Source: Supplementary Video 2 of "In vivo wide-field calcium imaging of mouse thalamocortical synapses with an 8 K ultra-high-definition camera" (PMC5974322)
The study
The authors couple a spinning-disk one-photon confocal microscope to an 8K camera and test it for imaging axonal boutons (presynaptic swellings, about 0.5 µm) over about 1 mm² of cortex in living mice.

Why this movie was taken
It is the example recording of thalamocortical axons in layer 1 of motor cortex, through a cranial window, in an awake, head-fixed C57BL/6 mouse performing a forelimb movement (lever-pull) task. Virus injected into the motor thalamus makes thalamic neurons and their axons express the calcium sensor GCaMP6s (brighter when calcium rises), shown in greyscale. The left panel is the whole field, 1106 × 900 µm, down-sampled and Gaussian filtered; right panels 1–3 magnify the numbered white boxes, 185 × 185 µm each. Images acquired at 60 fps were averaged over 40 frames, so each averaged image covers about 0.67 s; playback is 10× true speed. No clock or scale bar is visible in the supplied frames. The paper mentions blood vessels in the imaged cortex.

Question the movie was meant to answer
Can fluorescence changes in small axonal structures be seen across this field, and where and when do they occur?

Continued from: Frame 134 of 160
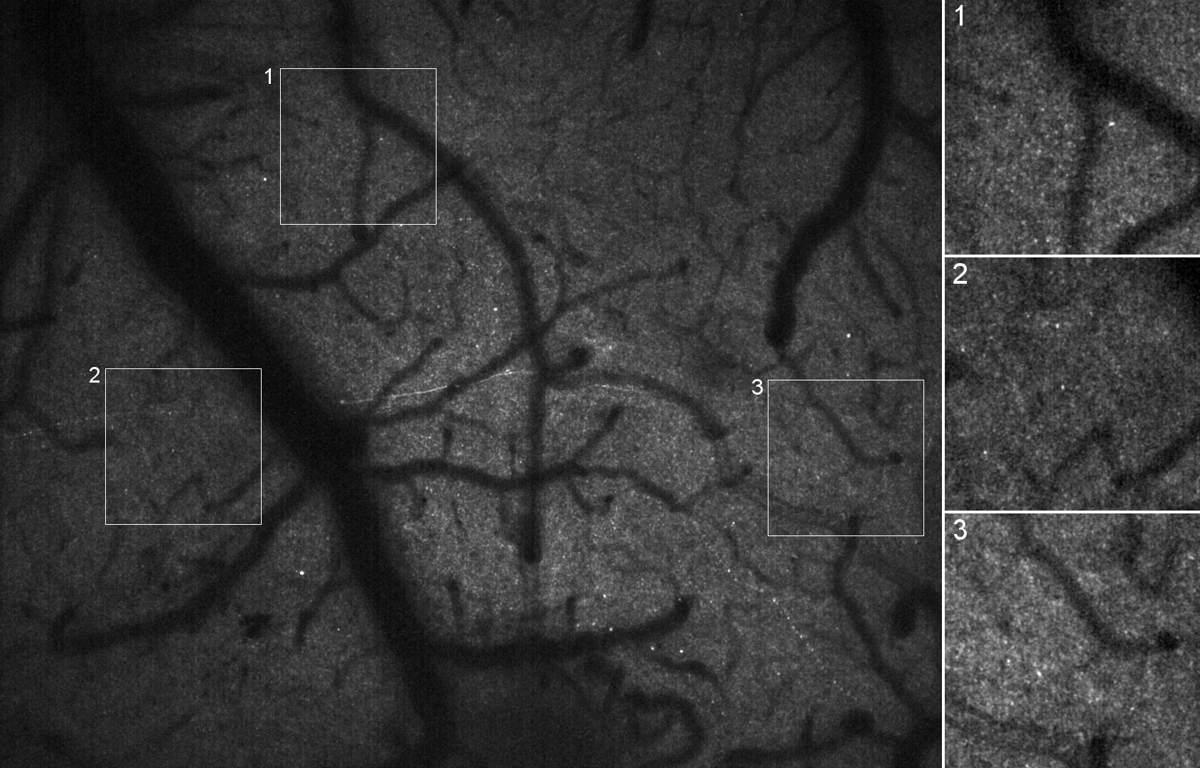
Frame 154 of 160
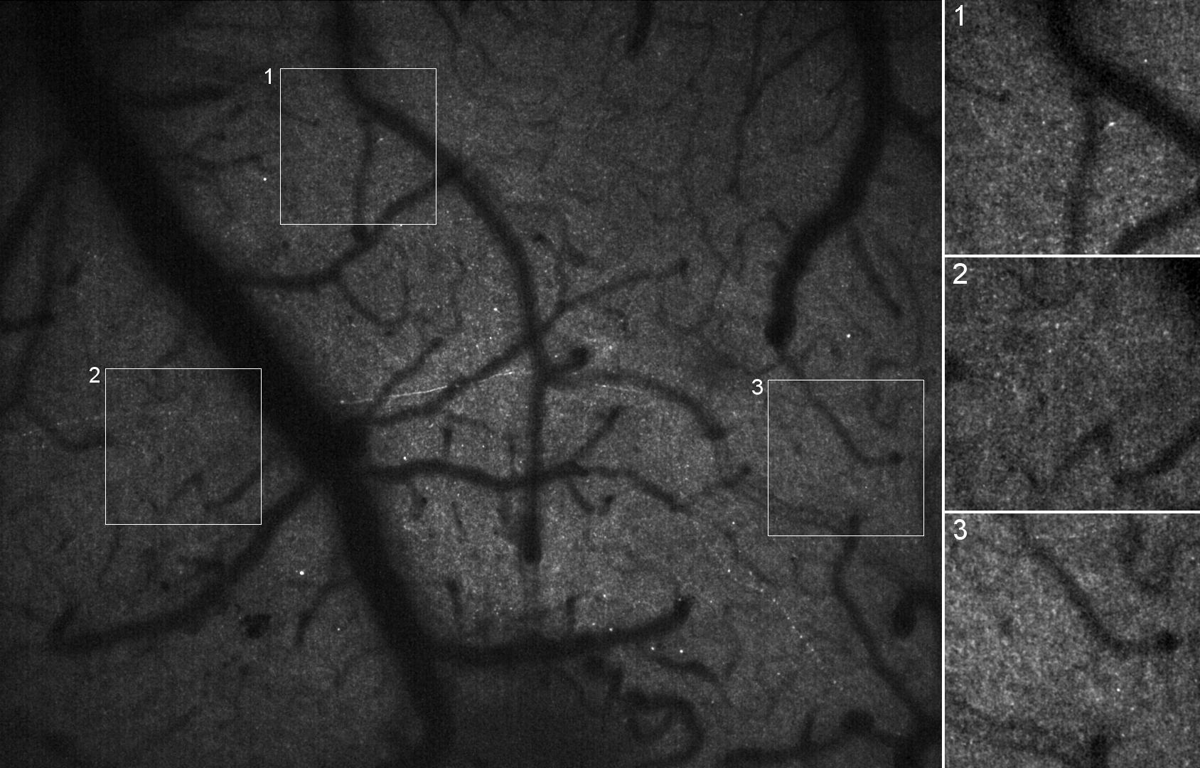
The thalamic axon population stays mostly quiet for about 13 s, with one small, brief rise and no full shared volley. Layer 1 haze lifts by roughly 9% at frames 145–148, peaking at 146, and is low again by 151. In region 2, a pair of puncta near the upper edge and one at the lower left stand out at 147 and are gone by 151. The lower-left punctum was also visible at 134 but not at 137, so one bouton may be intermittently active.

This small rise comes without the softening of fine detail that marks the larger volleys, and region 2's bent vessel, the beaded axon below region 3 and the continuous axon all stay steady. Brief calcium entry into some boutons, with little movement of the brain, is therefore the likeliest explanation, although a sub-micrometre shift could still move single boutons through focus.

Region 2's persistent punctum wavers but stays within the range it has shown before, so it still looks like a standing signal. The vessel along region 3's lower edge is pale for most of the interval while its neighbours hold.

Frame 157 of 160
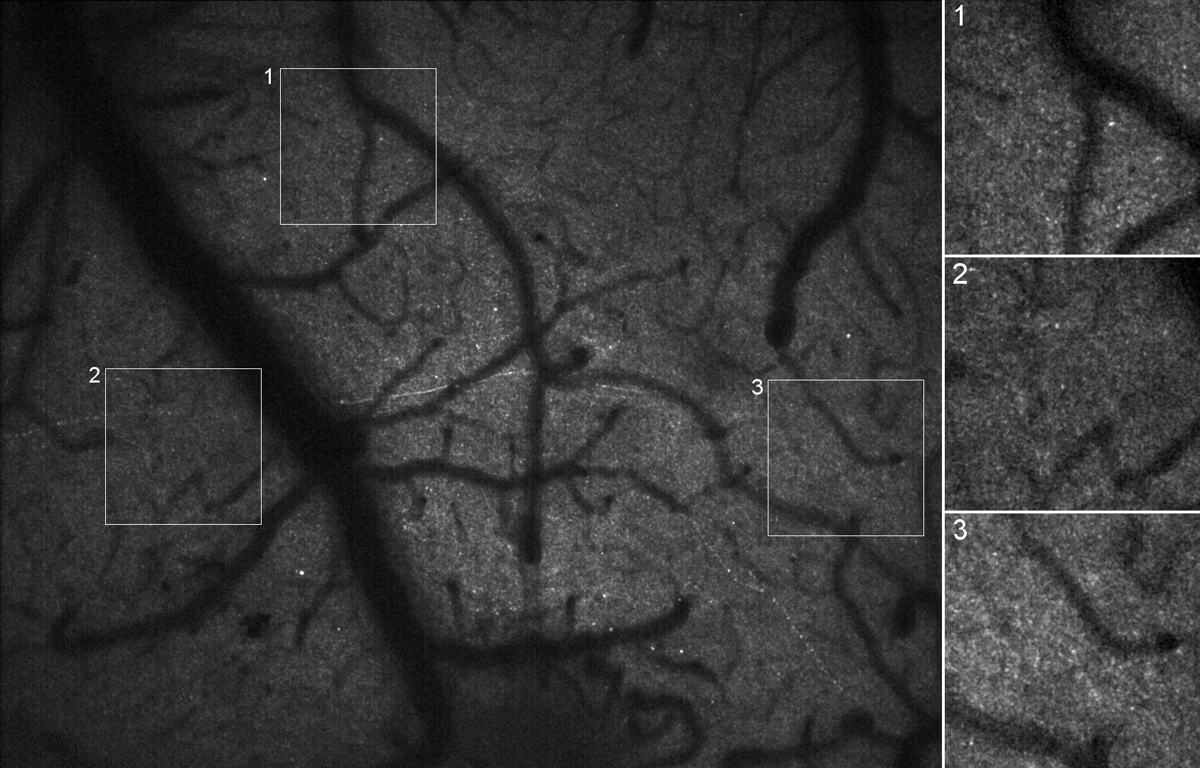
The thalamic axon population stays in its quiet phase for these 2 s, with no shared volley and no relighting of the bead row beside the central vessel. The clearest change is vascular: the vessel along region 3's lower edge darkens in one step at frame 155 and stays dark, together with its continuation beyond the junction. The beaded axon below it and the neighbouring vessels do not change with it, and the vessel's borders stay in place while its core darkens, so a local increase in absorbing blood is more likely than a drift in depth. It made a similar step around frame 29, also while the haze was low, so this change does not need a thalamic volley.

In region 2, a punctum beside the persistent one stands out at frames 155–156 and is nearly gone by 157. The same spot was bright at frames 35 and 62–64, so brief calcium entry into one bouton that fires now and then is plausible, although a lone small punctum could also pass through focus.

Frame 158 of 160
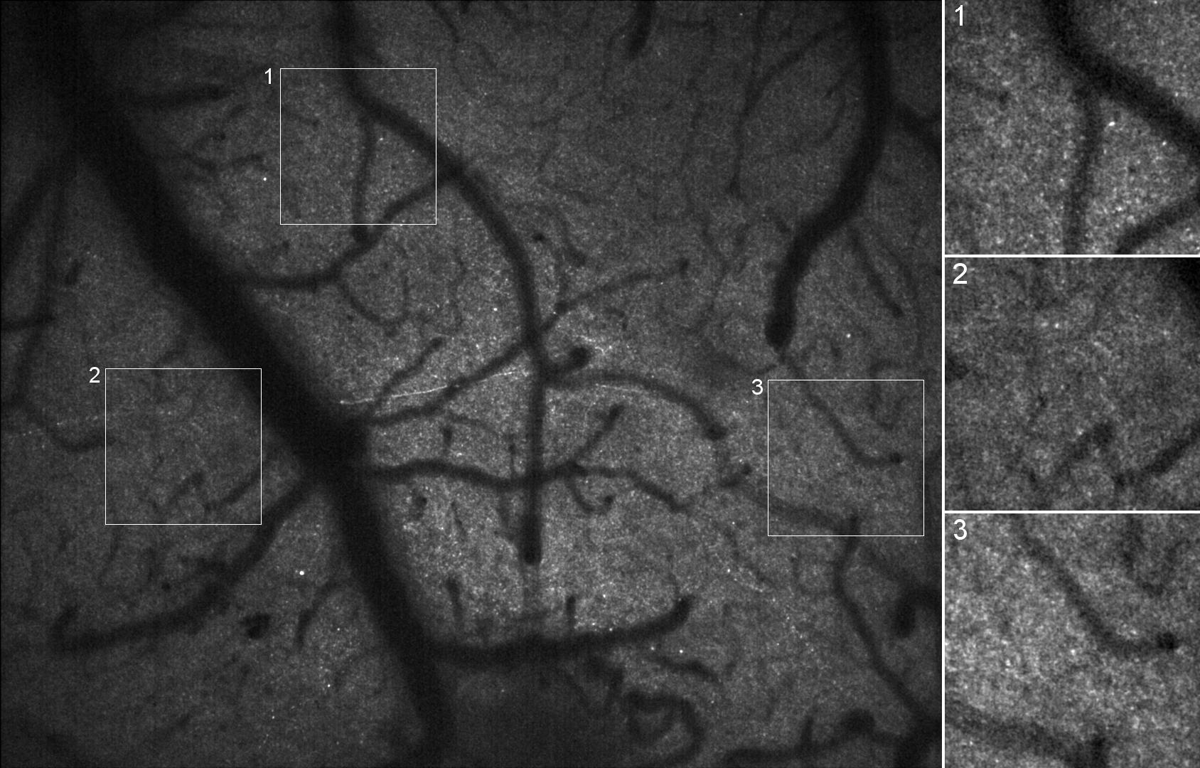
The thalamic axon population probably starts another shared volley, about 28 s after the last full one began. Layer 1 haze rises across most of the field within one averaged frame (about 0.67 s), and puncta emerge in regions 1 and 3, including several beside region 3's vessel, as expected if many boutons take up calcium together. In region 2, a second punctum appears next to the persistent one, along with a short, faint curved streak that could be a stretch of axon. The bead row beside the central vessel stays dark, as it did in the volley of frame 91.

Fine detail softens in this frame, as in earlier onsets, so the brain probably moves as the volley begins. The bead row approaching region 2 and the beaded axon below region 3 keep their signal, and the continuous axon changes little, although all are harder to pick out against the brighter neuropil. A movement accompanied by thalamic firing explains this better than a change of depth alone, but a small refocusing could still supply some of the new puncta.

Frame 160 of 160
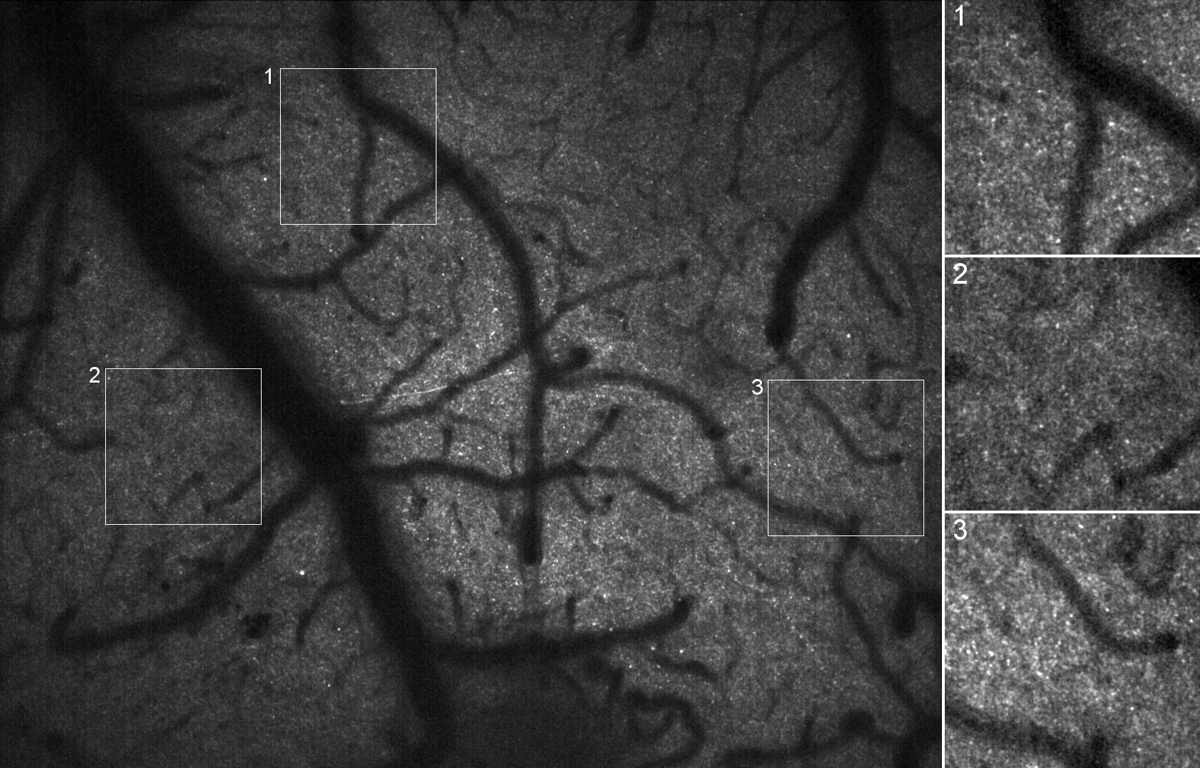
The thalamic axon population probably carries the new shared volley to a high level, and the recording ends before it winds down. Layer 1 haze climbs further at frame 159, about 20% above rest, and eases only slightly at 160, while many puncta crowd both sides of region 1's lower vessel and the lower part of region 3. Puncta beside the small vessel below the large branch point return as well. In region 2, a small cluster left of the bent vessel appears at 159 and persists at 160. It is the group that brightened alone at frames 23, 49 and 79, so boutons that fire in lulls can also be active in a shared bout.

Fine detail has recovered by 159–160, while haze and puncta are still high, so the brightening is not just the blur of movement. Vessels look sharper largely because the tissue around them is brighter, and the beaded axon below region 3 keeps its signal. Thalamic firing with movement fits the repeated pattern, but without the decay, a small lasting change of depth cannot be excluded here.

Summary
Motor-thalamus axons carry spikes to layer 1, where calcium entering their boutons triggers glutamate release onto mainly pyramidal-cell tufts and brightens GCaMP6s. Taking one frame as 0.67 s, the movie spans about 106 s. The axon population alternates between quiet periods and shared rises of the neuropil haze. Full rises begin near 3 s (frame 6), 8 s (13), 24 s (37), 34 s (52), 40 s (61), 60 s (91), 77 s (116) and 105 s (158), reaching about 16–30% above rest in all regions together. Smaller ones come near 67, 71, 85 and 97 s. Most fall over 2–3 s, as calcium clearance and slow sensor decay would predict; the last is cut off. Fine detail blurs for a frame or two at most onsets, so the brain probably moves as volleys begin. Depth seems largely stable: the continuous and beaded axons keep their own signal while brighter neuropil masks them. One vessel along region 3's lower edge lightens and darkens by itself, probably as its blood content changes.

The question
The movie answers the question largely. Fluorescence changes in small axonal structures are visible in all three regions and beyond them, both during shared bouts and alone. The best-supported calcium events are the bead row beside the central vessel (frames 13–16, 52–55, 61–66, 116–121 and weakly 129–131), one chain below region 3's vessel (63–66 and 118–121), a punctum beyond region 3 (41–45 and 116–120) and region 2's cluster, which fires in lulls (22–24, 49 and 79–80). They switch on and off while standing axons, puncta and vessels nearby hold. The 0.67 s averaging prevents spike timing. Without a lever trace, depth correction or bouton identification, neither the link to movement nor a presynaptic origin for each punctum is established.

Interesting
1. Volleys at frames 13, 53, 62 and 117 share the bead row and, in five of six pairings, much of their fine pattern of puncta, whereas those near 6, 38, 109 and 147 do not. Distinct groups of thalamic axons may serve different movements. Confidence is moderate, because a stereotyped displacement could refocus the same structures. A calcium-insensitive marker in the axons, several depths, and lever and body tracking would test this.

2. Axons may join a bout in order. The chain below region 3's vessel peaks about 1.3 s after the bead row lights or peaks in two bouts, and a cluster beside region 1's lower vessel stands out roughly 2–5 s after onset in five (frames 10, 44, 66–69, 94–96 and 124). Late boutons may signal movement's end or outcome. Confidence is low to moderate: the chain repeats only twice and the cluster is weak. Unaveraged 60 fps data aligned to lever release and reward would test it.

3. Region 3's lower vessel darkens in several bouts but also in single steps during lulls (frames 29 and 155), while its neighbours stay constant. Local red-cell content or flow may be changing. Confidence is moderate for a local blood change and low for any coupling to thalamic firing. Labelled plasma imaged together with the axons would test it.

